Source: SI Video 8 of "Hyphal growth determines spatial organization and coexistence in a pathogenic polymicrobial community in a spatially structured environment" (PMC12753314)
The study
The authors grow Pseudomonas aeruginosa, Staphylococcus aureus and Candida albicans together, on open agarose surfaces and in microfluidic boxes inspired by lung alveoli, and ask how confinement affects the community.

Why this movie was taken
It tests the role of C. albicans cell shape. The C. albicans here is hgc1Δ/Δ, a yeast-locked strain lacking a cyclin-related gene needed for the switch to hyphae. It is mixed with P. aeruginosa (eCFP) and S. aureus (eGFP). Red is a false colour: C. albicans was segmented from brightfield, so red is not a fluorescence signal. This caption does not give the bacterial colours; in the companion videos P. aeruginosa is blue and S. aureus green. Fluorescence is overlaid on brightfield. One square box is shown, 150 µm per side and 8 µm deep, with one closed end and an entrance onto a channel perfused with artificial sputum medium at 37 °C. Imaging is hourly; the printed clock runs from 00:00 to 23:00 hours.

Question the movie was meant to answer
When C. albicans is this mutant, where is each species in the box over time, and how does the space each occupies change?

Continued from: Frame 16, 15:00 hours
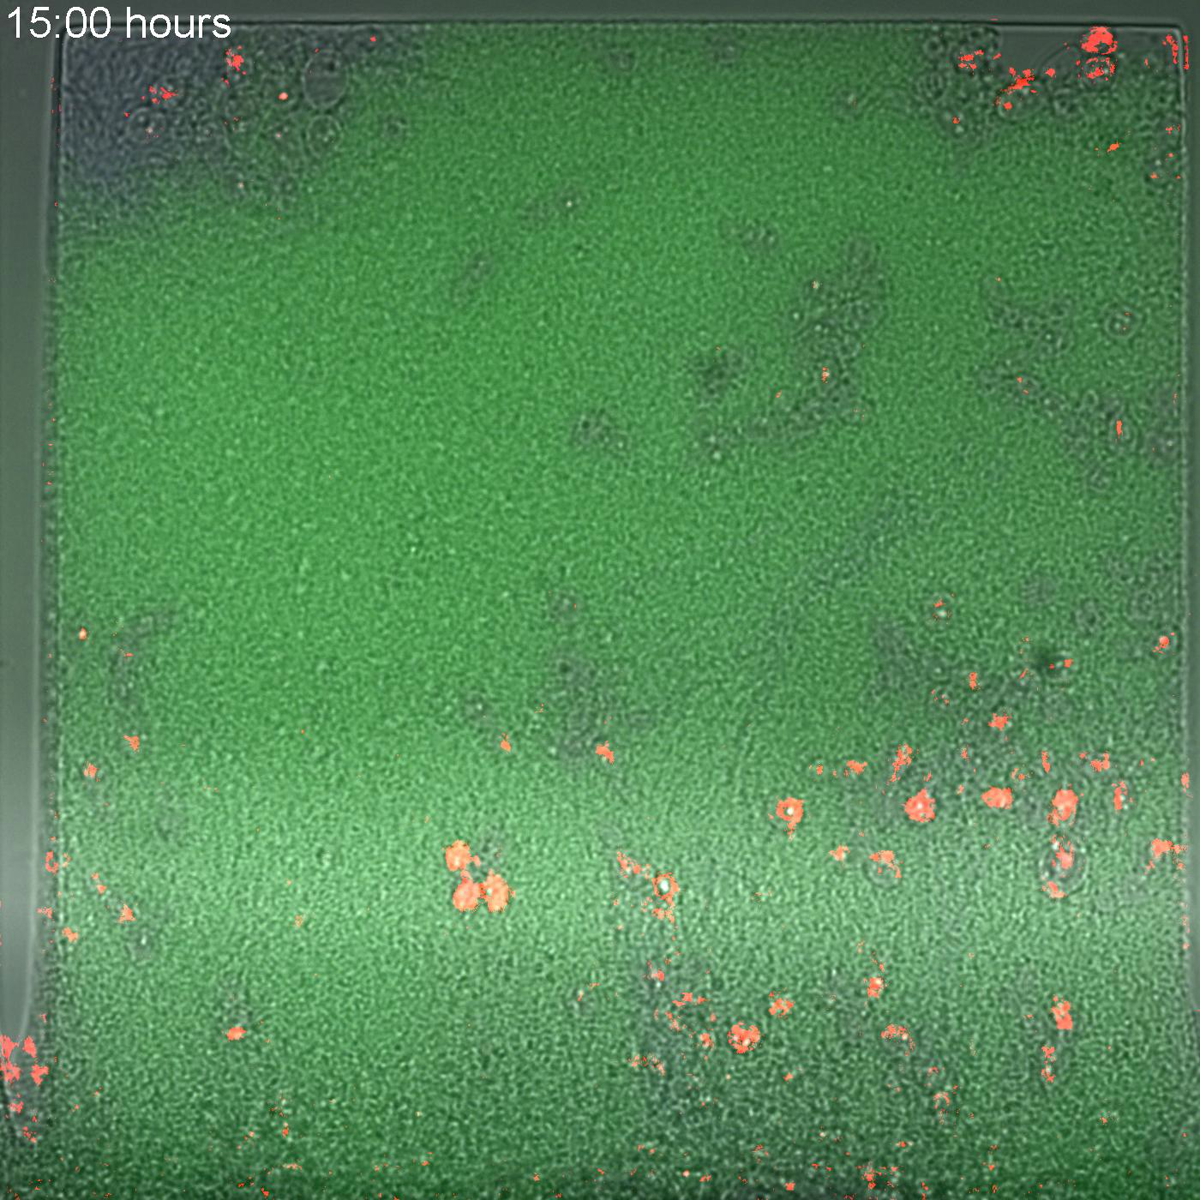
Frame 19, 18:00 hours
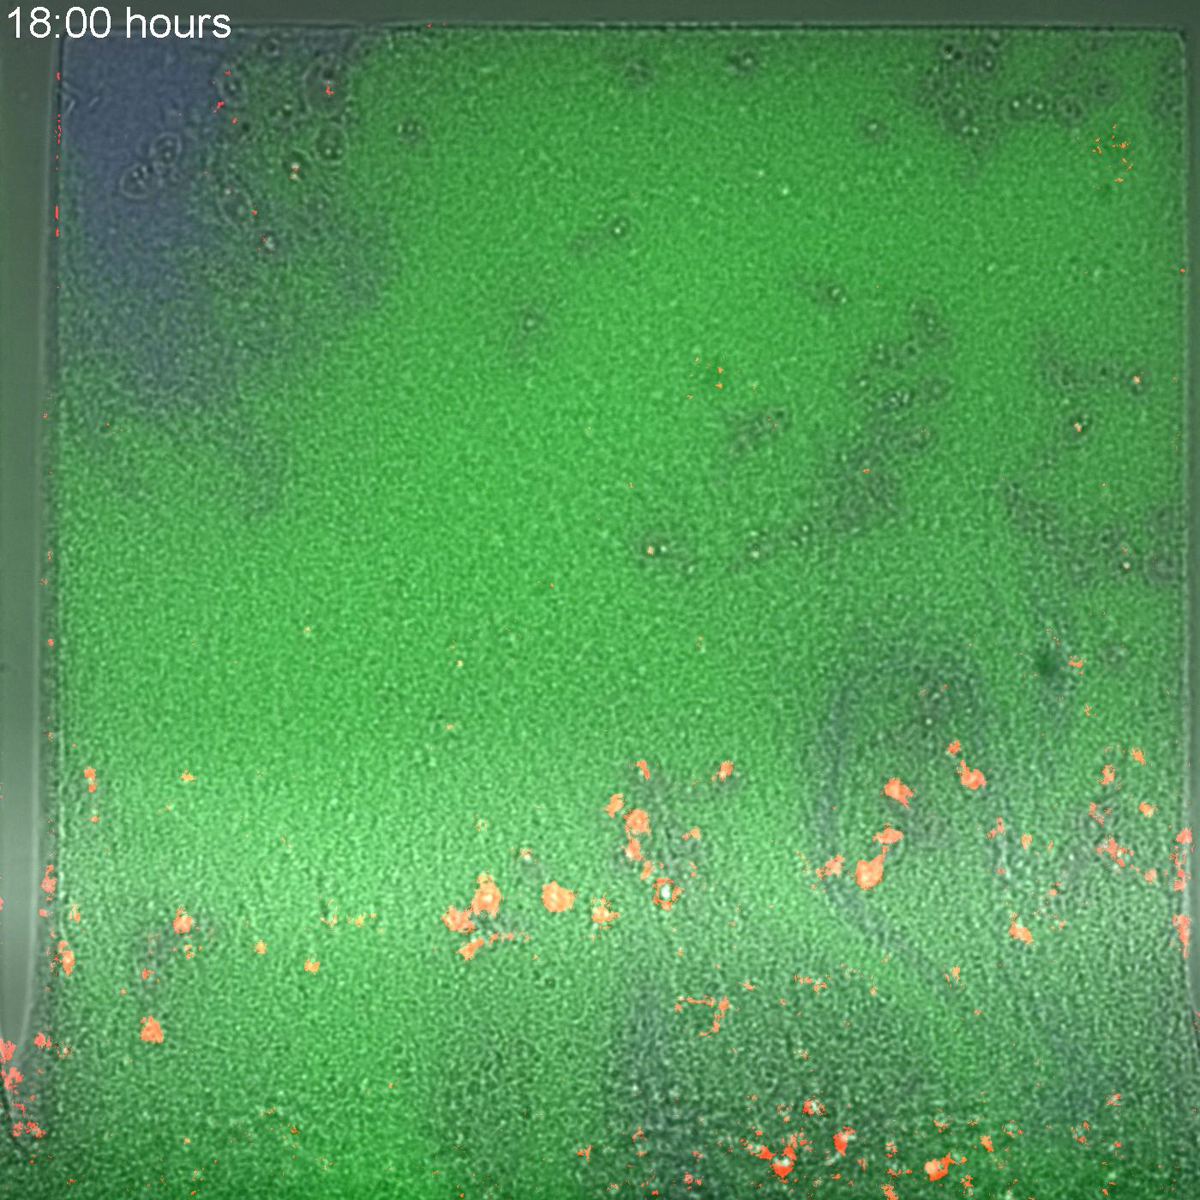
*P. aeruginosa* now takes back space from within the *S. aureus* mass. Its patch in the closed-end corner changes little until 16:00, then extends along the side wall from about 23 to 30 µm by 17:00 and 50 µm by 18:00, with stronger eCFP that supports the earlier identification. Between the eCFP core and the bright eGFP lies a dim zone, probably a mixed layer, though *S. aureus* inhibition is possible too.

During the last hour, faint yeast outlines move together away from the corner and toward the mouth. Growth in a box with one exit probably pushes the whole pack outward, carrying yeast passively.

*S. aureus* fills the other closed-end corner by 16:00 and its eGFP brightens, so it still dominates. In the opposite half, however, curved bands of weak eGFP become clear from 16:00 and carry slight eCFP at 17:00, probably sheared streams of *P. aeruginosa* that had lain buried among the cocci. *C. albicans* stays yeast-form, and its mouth-side cells rearrange hourly. Even the apparently wedged trio shifts and loosens, so its anchorage was weak.

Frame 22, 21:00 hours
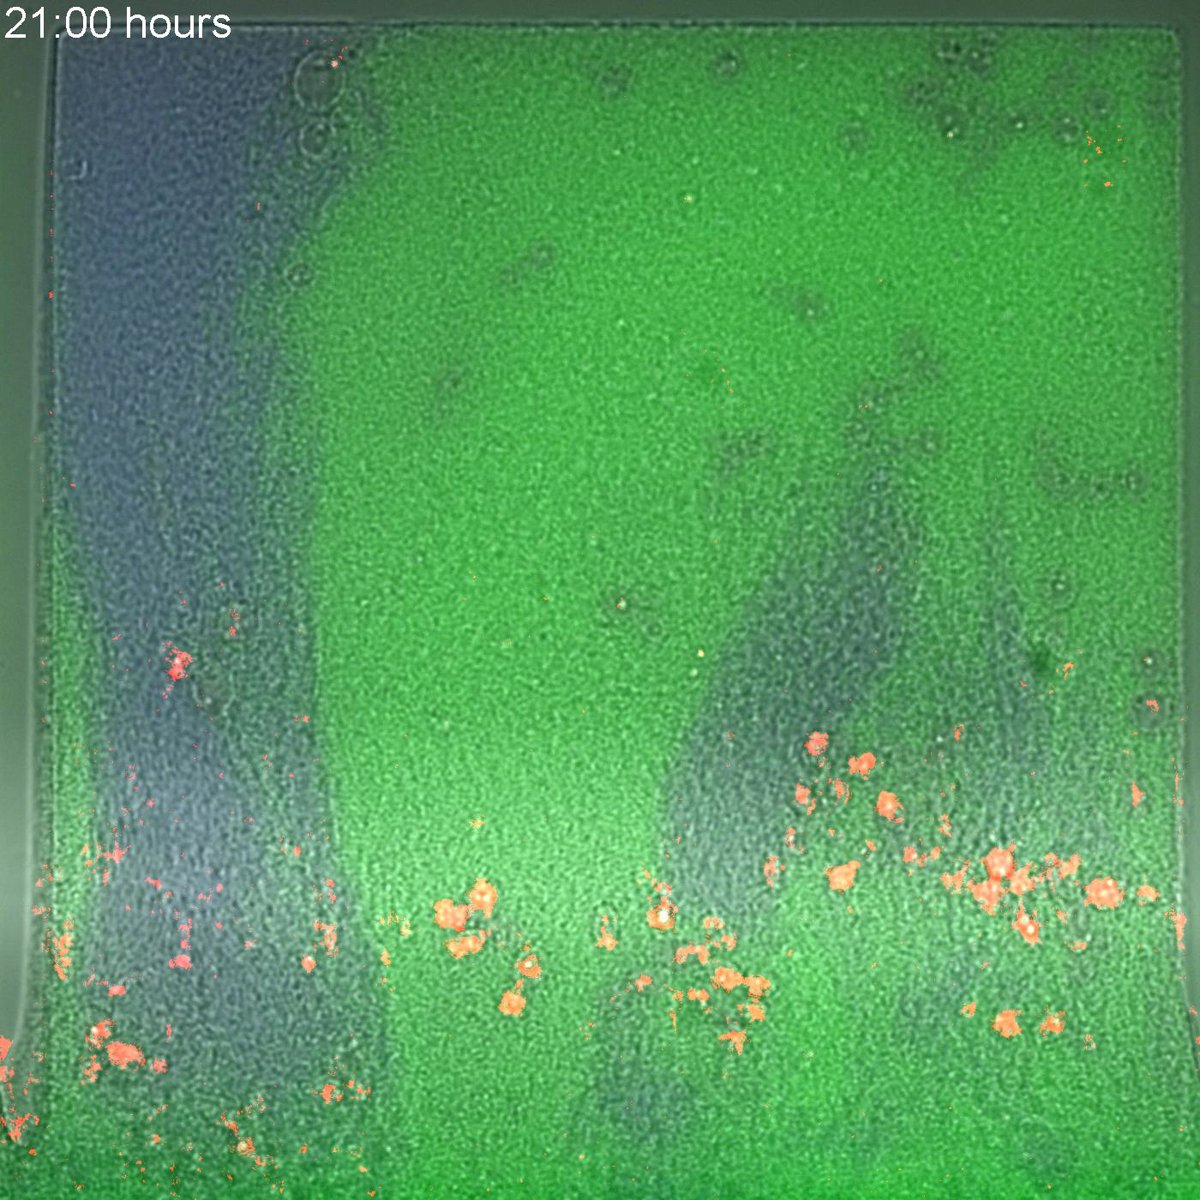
*P. aeruginosa* has broken through *S. aureus* to the mouth. Its eCFP lane runs nearly the length of the box by 19:00, an advance of some 80–90 µm in one hour. Dividing at the front would be too slow. A yeast pair in the patch travels about 35 µm the same way in that hour, so the contents move in bulk rather than only the rods crawling; the growing closed-end population probably pushes material out, fastest near the exit. A strip of *S. aureus* survives between lane and wall. The lane then mainly widens, its core near the closed end growing from roughly 20 to over 30 µm, while the dim border narrows as *S. aureus* also shifts toward it. That favours a mixed layer being flushed out.

Most corner yeast are carried away down the lane, whereas a yeast group in the neighbouring *S. aureus* near the mouth barely moves: the lane slides past slower cocci. Bright eGFP beside it shows no obvious killing, though stable GFP cannot report growth.

In the other half, a low-eGFP patch lengthens into a wedge by 21:00, and its eCFP area expands more than fourfold in the last hour, so this is a second *P. aeruginosa* stream. *C. albicans* remains unfilamented and passive.

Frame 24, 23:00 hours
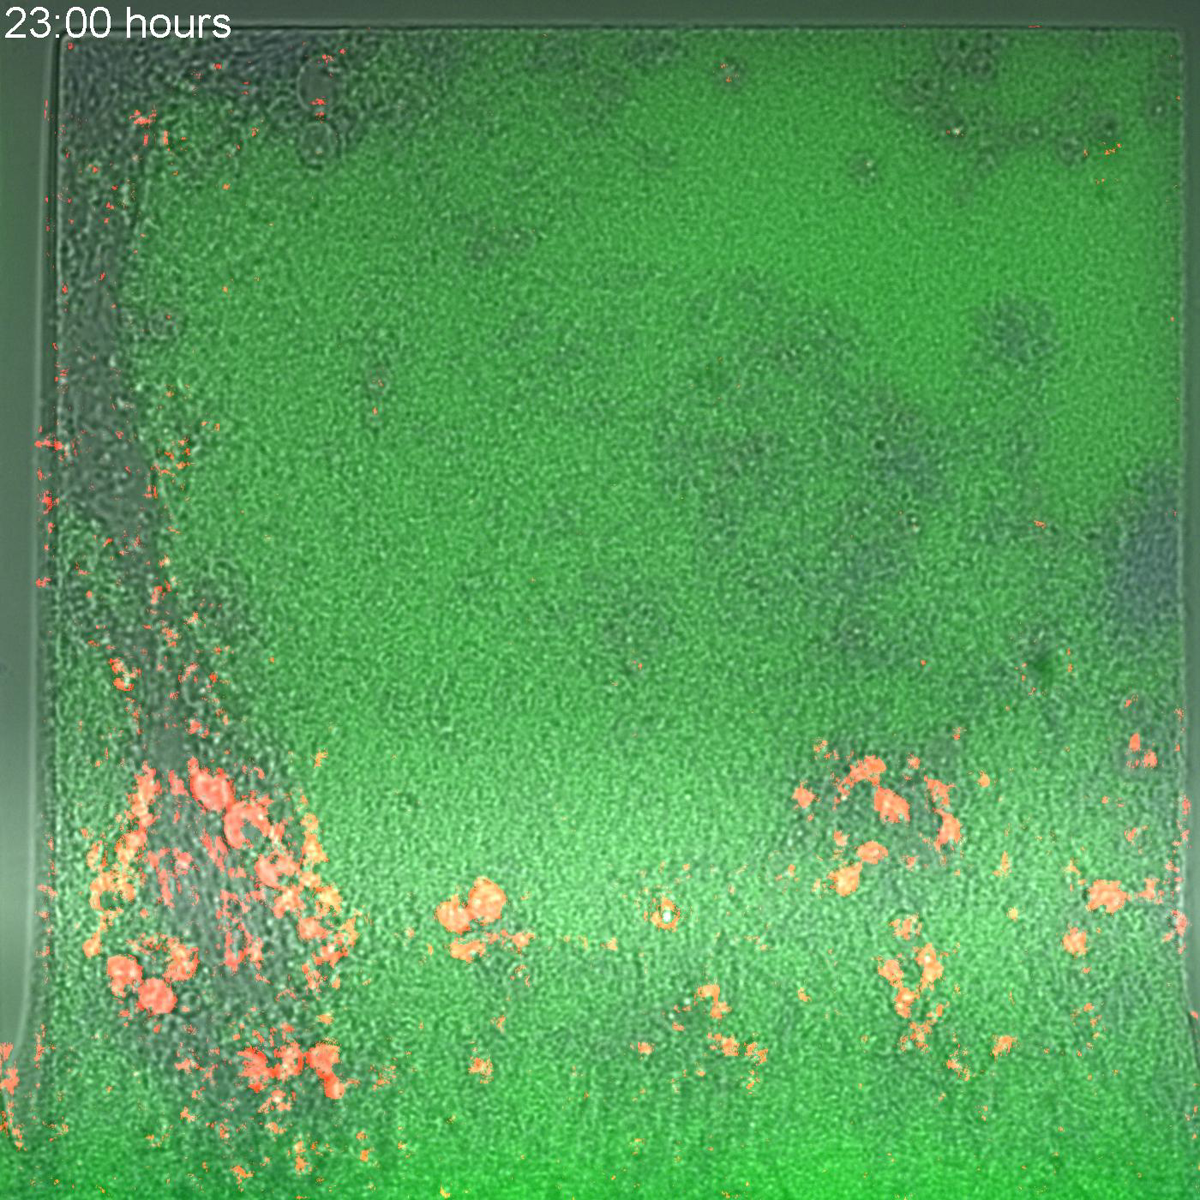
The *P. aeruginosa* lane collapses. Between 21:00 and 22:00 its eCFP falls to background, and *S. aureus* spreads into its flank; the remaining dark strip then narrows from about 14 to 9 µm. Bare floor shows between scattered cells where rods had been densely packed, so the lane has physically lost cells. Sudden expulsion through the mouth is the likeliest cause, followed by cocci relaxing into the space. The cocci also look coarser and eGFP dims by about a tenth, as if the whole pack had loosened or thinned. Cells carrying neither reporter persist in the closed-end corner, so lysis or loss of eCFP could contribute. An exposure change cannot explain it, because eCFP brightens elsewhere meanwhile. The companion box without *C. albicans* shows the same sudden loss after its streams near the mouth.

The opposite wedge likewise disperses into faint patches within *S. aureus*, but an eCFP patch at the far side wall enlarges to roughly 20 µm long, so *P. aeruginosa* persists and may be starting another stream.

Round yeast abruptly populate the mouth-side end of the old lane, too fast for budding; they were probably carried in or uncovered. Some thin marked streaks there look like bacterial texture, so fungal area is now overestimated. The nearby trio holds while neighbours vanish.

By the end, yeast-form *C. albicans* lingers mainly near the mouth, *S. aureus* dominates and *P. aeruginosa*'s gain proves reversible.

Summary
In a box fed and emptied through one end, each species holds space by outgrowing its neighbours and resisting being pushed out. From 00:00 to 06:00, yeast-locked *C. albicans* budded slowly into compact, loosely held clusters, with no filaments. Packets of probable *S. aureus* appeared inside one cluster at 04:00–06:00, merged by 09:00 as eGFP emerged, and advanced as a cohesive mass over about two-thirds of the box by 12:00 and nearly all of it by 15:00. The cocci displaced, broke up and buried the yeast.

*P. aeruginosa* rods nearer the mouth were probably overrun, but fine-textured bacteria filled a closed-end corner from about 10:00 and gained eCFP between 12:00 and 14:00. This patch extended along the side wall by 18:00 and reached the mouth region as a lane by 19:00, probably pushed out by growth behind it. The lane collapsed between 21:00 and 22:00, losing cells as well as eCFP, and *S. aureus* relaxed into the space. At 23:00 *S. aureus* dominates, with yeast mainly near the mouth and a new eCFP patch at the far side wall.

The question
The movie answers this partly. *C. albicans* starts scattered, thickens mainly near the mouth, and its marked area roughly doubles from 8% of the view to a peak near 18% at 07:00–08:00. It then falls below 1% by 15:00, ending as remnants mostly in the mouth half. *S. aureus* spreads from the mouth-side yeast cluster to nearly the whole box (06:00–15:00) and still dominates at 23:00. *P. aeruginosa* is clearly visible first in a closed-end corner, gains a side-wall lane and a second stream (18:00–21:00), then largely loses both.

Bacterial trends are clear, although early *P. aeruginosa* shows almost no eCFP. Late fungal area is unreliable because buried yeast go unmarked and some bacterial texture is marked. In the paper's companion boxes with hypha-forming *C. albicans*, filaments cross the box by 03:00–04:00 and the fungus still occupies much of the closed-end half at the end, whereas the box with bacteria alone closely resembles this one. That fits compact yeast being unable to hold space, but starting cell numbers differ and each condition is one example, so cell shape is not proven to be the cause.

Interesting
1. *P. aeruginosa* gained ground from the closed end, farthest from the medium, then lost it abruptly. Cells there may act as a source that pushes everything downstream, until the pack loosens and discharges. The companion box without *C. albicans* repeats both the closed-end streams and the sudden loss, so yeast are not needed. Confidence in the rise and loss is high, in the mechanism moderate. Imaging every minute with tracer beads, with the channel flow recorded, could separate growth-driven expulsion from a flow disturbance or lysis.

2. *S. aureus* first formed obvious colonies inside a yeast cluster, which suggests that yeast shelter or bind it. Yet without fungus, cocci also settled near the same side wall by 06:00–07:00 and filled the box by about 14:00, and in other work *S. aureus* adheres about eight times less strongly to yeast than to hyphae (PMC3538519). The site, perhaps with slow flow, may matter more than the yeast. Confidence is moderate that yeast are dispensable. Many boxes with yeast-sized beads, killed yeast or no yeast could test whether they still speed seeding.

3. *S. aureus* kept bright eGFP beside *P. aeruginosa* for hours, then spread back. Outflow may dilute inhibitors, or the cocci may be arrested but intact. Confidence in survival is moderate, since stable GFP outlasts growth. A dead-cell stain, a short-lived reporter and *P. aeruginosa* lacking HQNO (a respiratory inhibitor) could test this.

